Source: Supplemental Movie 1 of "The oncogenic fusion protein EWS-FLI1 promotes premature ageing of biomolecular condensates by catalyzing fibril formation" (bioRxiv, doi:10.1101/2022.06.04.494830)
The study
The authors work with purified human proteins in solution, without cells. They study condensates (droplets formed by liquid-liquid phase separation) of the low-complexity domain of EWS (EWS LCD, residues 1-264), and test how the DNA-binding domain of FLI1, its partner in the Ewing sarcoma fusion protein EWS-FLI1, affects them.

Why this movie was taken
It belongs to a set of four comparing EWS LCD condensates alone or mixed with FLI1 DNA-binding domain or EWS RNA-binding constructs. The caption gives only the movie number, and the text cites Movies 1 and 2 together. This one is most likely EWS LCD alone, the baseline, but that is inferred. The matching still images used 25 µM EWS LCD in 100 mM NaCl, with any added protein equimolar; the movie's own conditions are not stated. It is a single greyscale transmitted-light view, with no fluorescent marker. Scale bar 10 µm. There are 301 frames; the frame interval and total duration are not given.

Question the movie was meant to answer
How do the condensates behave over time, including when neighbours come into contact, and do their shape, size or number change?

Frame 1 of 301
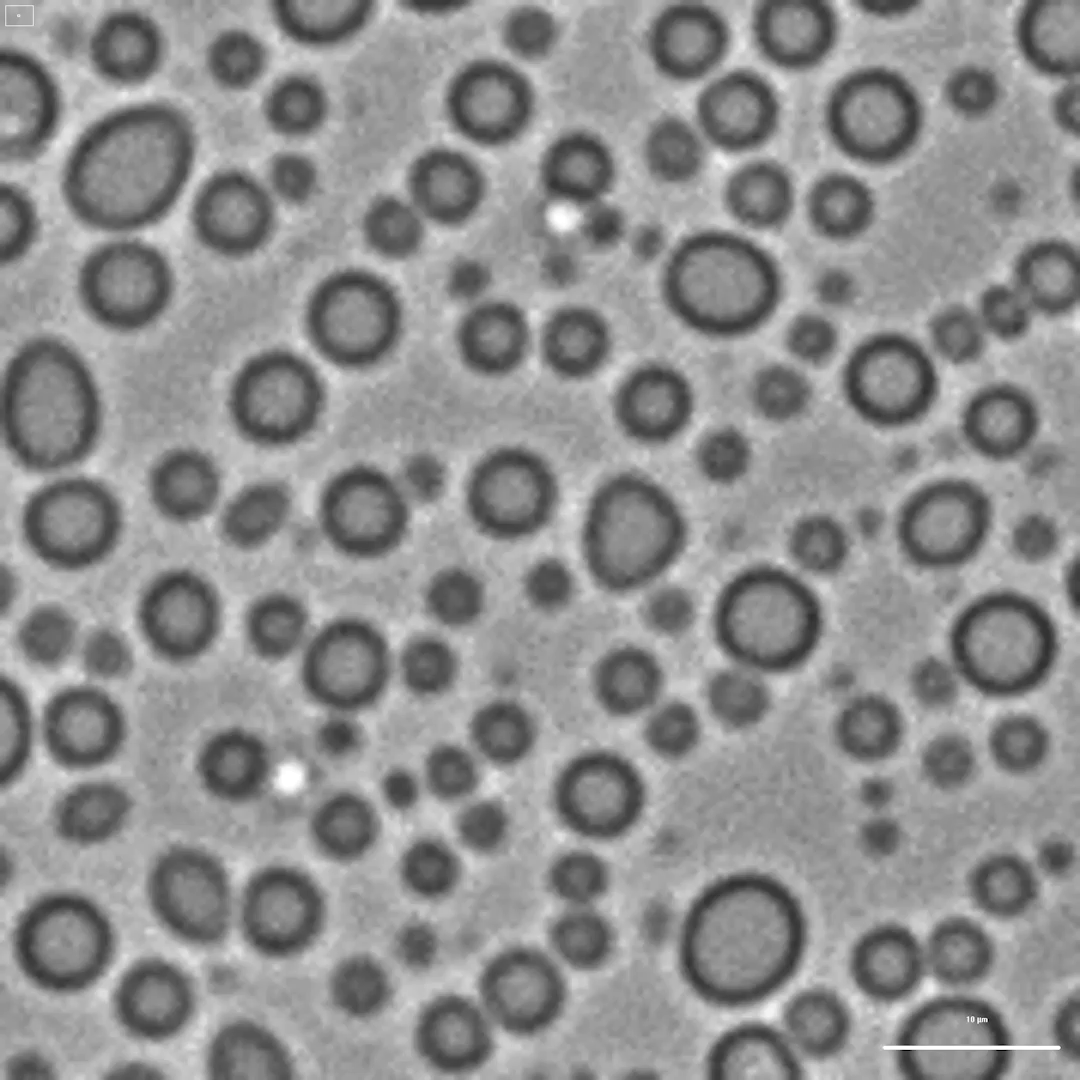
The EWS low-complexity domain is a disordered chain rich in repeated tyrosine, glycine, serine and glutamine. In other work on this same domain, weak, multivalent contacts driven mainly by tyrosine let chains condense into a protein-rich phase while a dilute phase remains in solution (PMC10634919). With no cell machinery present, intermolecular attraction, surface tension, diffusion and settling should govern what the droplets do. The experiment asks whether they stay liquid, merging and rounding up, or resist fusion; this movie is probably the FLI1-free baseline.

Phase separation is already well advanced: dozens of separate condensates, from little more than 1 µm to about 7 µm across, crowd the field, with refraction at the protein–buffer boundary giving the larger ones dark rims. Most have round outlines, as expected when surface tension minimises the interface. Several are oval or egg-shaped, including some of the largest, which may be recent mergers still relaxing, or droplets held out of round by adhesion to the glass. Several neighbours sit almost touching with separate outlines, so they either have not yet fused or lie at different heights. The range of sizes fits earlier coalescence, but uneven nucleation and growth could also produce it. One frame cannot establish fluidity; how neighbours and ovals change will test it.

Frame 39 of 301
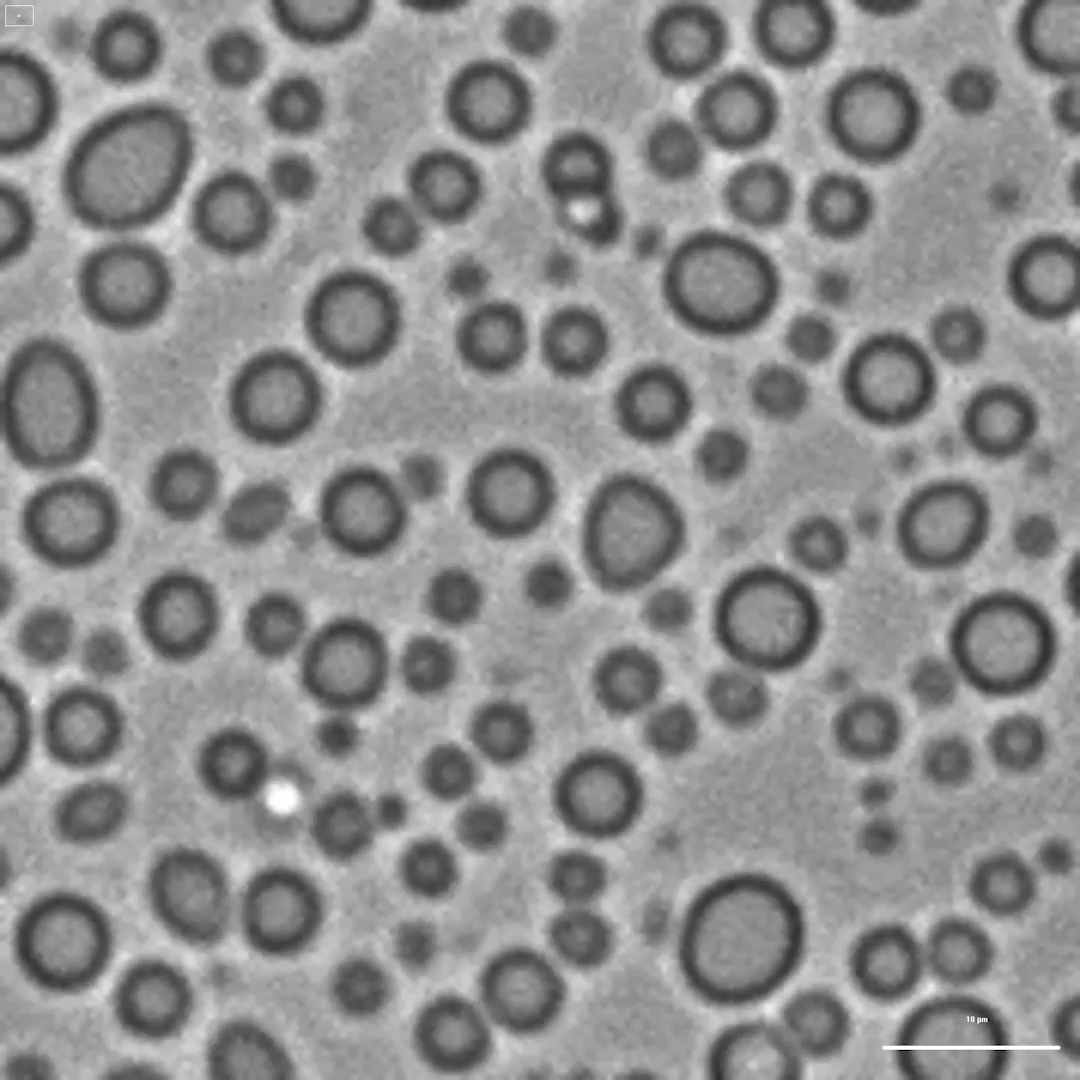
The EWS condensates are fluid enough to fuse. Near the edge of the field, the middle droplet of a row of three has merged into its larger neighbour, leaving one bigger, nearly round droplet; the third is still separate. The pair is two touching droplets in frame 2 and one nearly round drop in frame 3, so surface tension quickly overcame internal viscosity, probably because the low-complexity chains keep breaking and remaking their weak contacts.

This is the only clear merger, and most close neighbours have hardly moved. One small, mobile condensate drifts against a larger one, seems to touch it, separates, then comes back. They may pass at different heights, or a thin buffer film keeps them apart. The wandering bright spots are probably small droplets floating out of focus above the settled layer. The one in the upper cluster drifts until it overlaps a small dark droplet and shows an outline of its own. Another wanders over a droplet cut by the lower edge, smudging its rim.

The large ovals and the egg-shaped droplet have not relaxed. Given how fast the merged droplet rounded, I now favour adhesion to the glass over recent fusion as the cause of their shape.

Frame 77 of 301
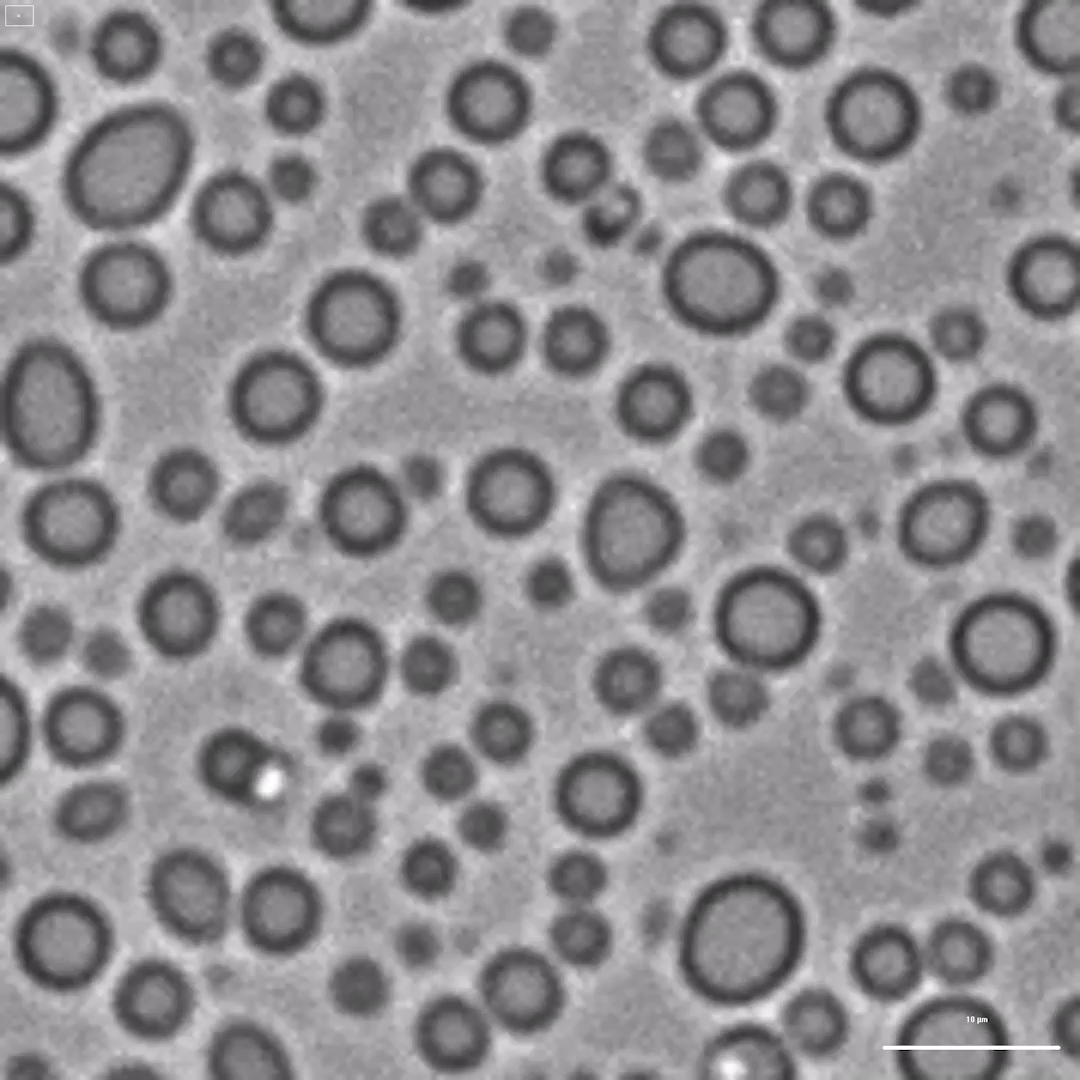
No further EWS condensates clearly fuse in this interval, so coalescence seems limited by how often droplets meet and join rather than by how fast they relax afterward. Nearly every droplet keeps its place, size and outline, and similarly small neighbours stay put while one condensate about 2 µm across jitters freely. Settled droplets are therefore probably pinned to the glass, with only the unattached one showing obvious Brownian motion.

That small droplet moves around its larger neighbour and appears to press against or overlap its rim, yet both outlines remain distinct. A thin buffer film or a height difference could still explain this.

The bright spots jiggle but stay near the same condensates, so I would revise "floating": they may be small droplets resting on or between settled ones, focusing light above them. The unchanged ovals further support pinning, and small droplets show no clear shrinkage that would indicate Ostwald ripening on this timescale.

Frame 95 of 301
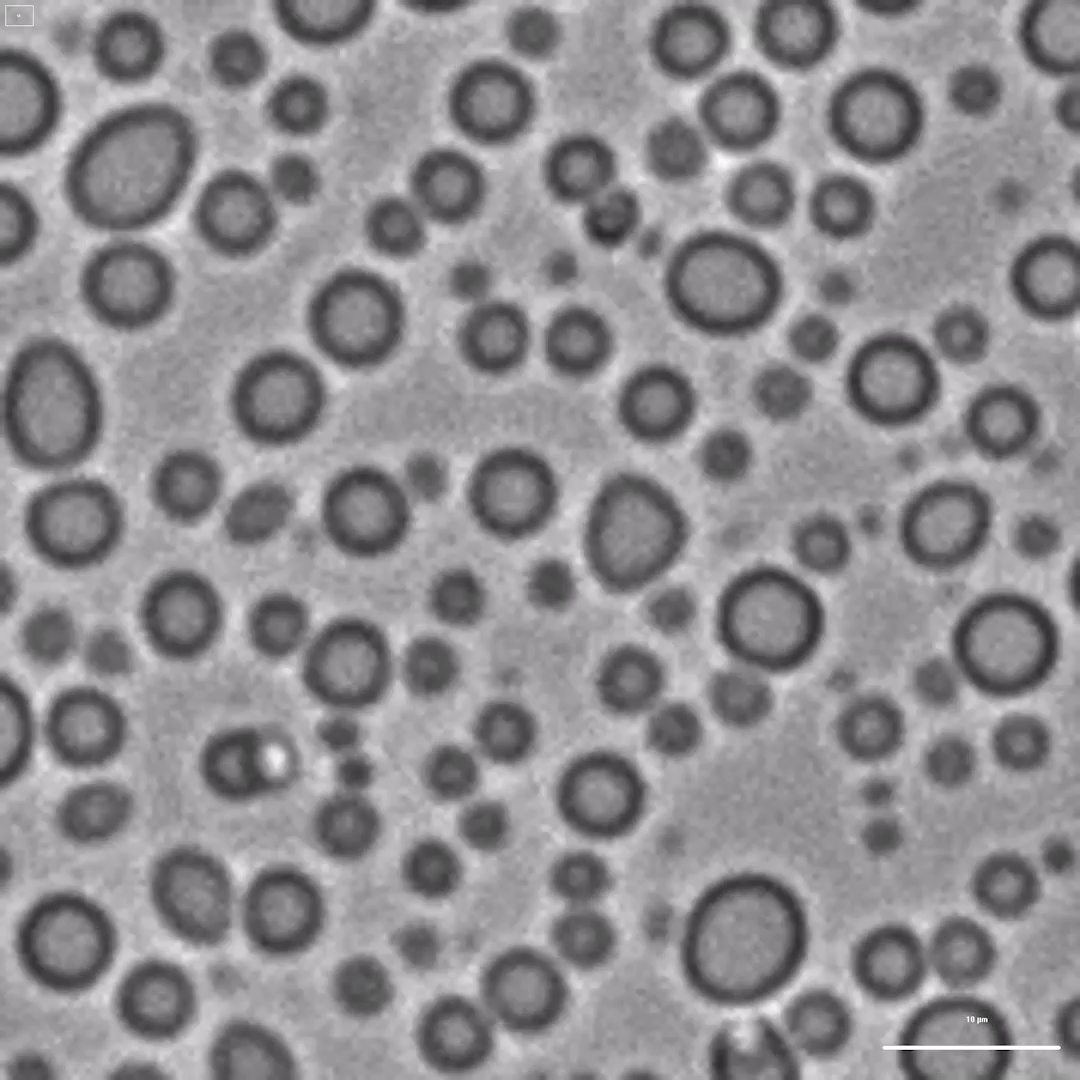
The EWS condensates still meet more often than they merge: I see no new fusion, and the settled droplets keep their sizes and shapes, ovals included. The free droplet, about 2 µm across, makes the point best. It starts against a larger neighbour, wanders off through the buffer, then drifts back until it lies against a similarly small droplet on its other side. All three outlines stay distinct. The reversals fit Brownian motion rather than directed attraction. Because the earlier merger relaxed so quickly, the delay probably lies before the interfaces join, in draining the buffer film between them, though a difference in height could still prevent true contact.

The bright spots keep shifting around the rims of the same hosts, one now ringed by a faint round outline. That strengthens the idea of small droplets perched on or beside settled ones, mobile but not absorbed, although a trapped particle or bubble would not be excluded without focal sections.

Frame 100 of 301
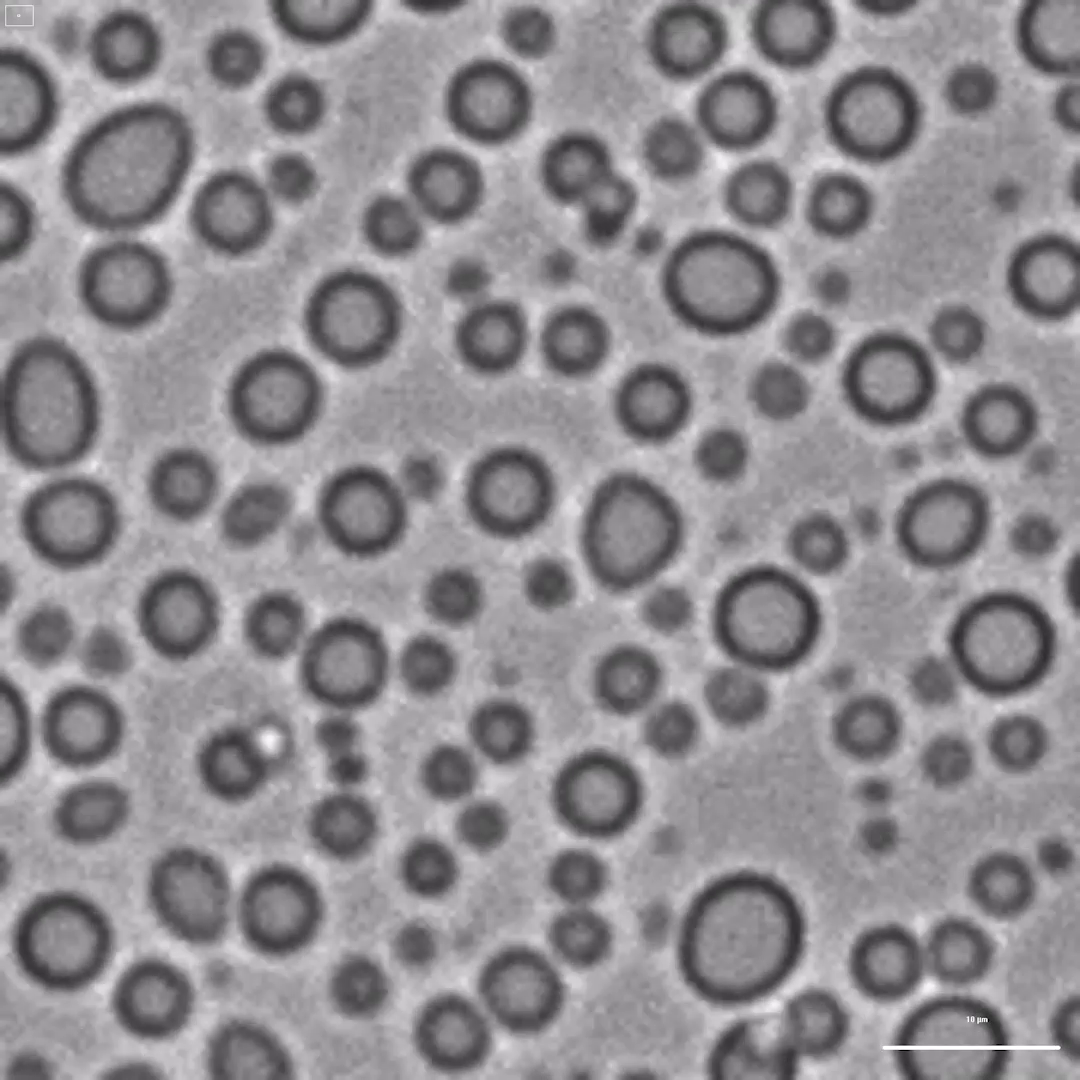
The small EWS condensates keep colliding without fusing, so contact alone does not commit them to coalescence. The free droplet closes on its roughly 2 µm neighbour, the two dark bodies briefly run together, part slightly, press close again, and end as two distinct droplets of unchanged size. A true liquid bridge would probably have pulled them into one sphere, given the earlier fast merger. Repeated reversal instead points to Brownian encounters in which a buffer film survives, or to partial overlap at different heights.

The bright-centred body swings from beside its host to the host's upper shoulder, still ringed by a faint round outline. The host stays in place, so the body slides around it without being absorbed. Another spot, at the field's lower edge, shifts toward the gap beside a neighbour. In the upper cluster, the mobile droplet that has lain over a small dark one since before frame 39 moves off-centre toward the larger droplet above, so its pale centre overlaps that droplet's rim; this long stacking has not led to fusion. Elsewhere, sizes and ovals are unchanged.

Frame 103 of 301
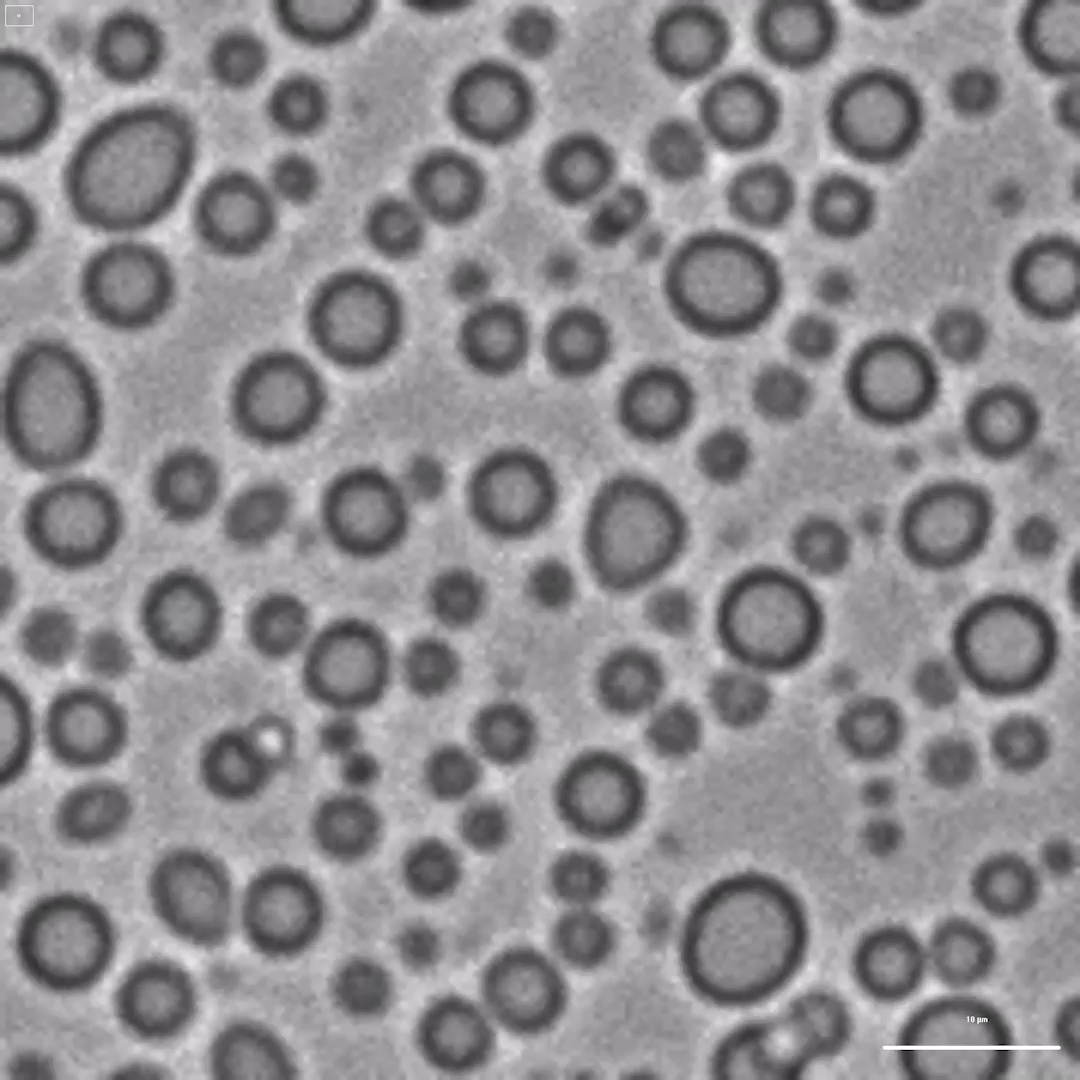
The small EWS condensates still meet without merging. The free droplet parts from its small neighbour, closes in again, then shifts sideways by about 0.7 µm along the neighbour's edge while staying close. Both keep their size and separate outlines. This reversal supports the earlier reading of Brownian encounters that stop short of a liquid bridge, though a height difference still cannot be excluded.

The bodies thought to be perched also keep moving. In the upper cluster, the pale-centred one shifts off the rim of the larger droplet above, whose outline is now clear, but still overlaps the small dark droplet beside it. The lower-edge spot moves further into the gap between its host and the adjacent droplet, without visibly drawing them together. The bright-centred body stays at its host's shoulder, its ring now sharper, perhaps because its height changed slightly. That outline favours a distinct small sphere over a glint from the host, but not specifically a protein droplet.

The settled condensates, ovals included, have not changed.

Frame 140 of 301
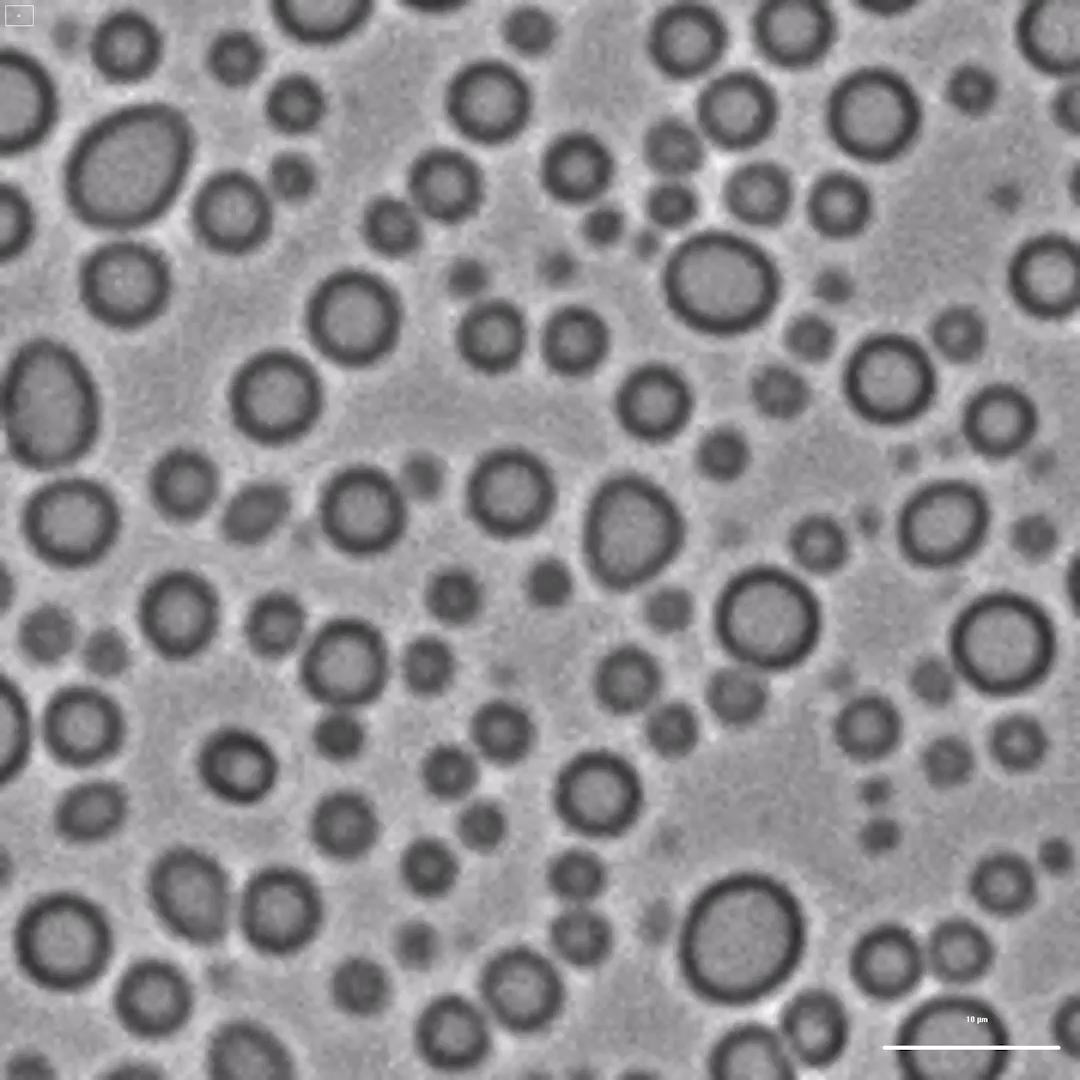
The EWS condensates now resume fusing, which shows that the long delay lay before the interfaces joined. The free droplet parts from and returns to its small neighbour, then between frames 139 and 140 the touching pair becomes one round, larger droplet, about the size expected if their volumes add. The buffer film probably ruptured at last, and surface tension rounded the product within a single frame.

The perched bodies also move. In the upper cluster, the pale-centred one slides off the small dark droplet, passes over a still smaller one, and ends beneath a 3 µm neighbour as an ordinary dark, round droplet. This supports droplets viewed at different heights and argues against a bubble there. At the lower edge, the bright spot crosses its host, enters the gap, then moves onto the adjacent droplet. That droplet now has a thick rim and an off-centre pale patch, so overlap is more likely than fusion. The bright-centred body rocks along one side of its host, then slides inward. Their shared outline is round in some frames and elongated in the next, which favours stacking over a merger steadily rounding.

The pinned ovals remain unrelaxed.

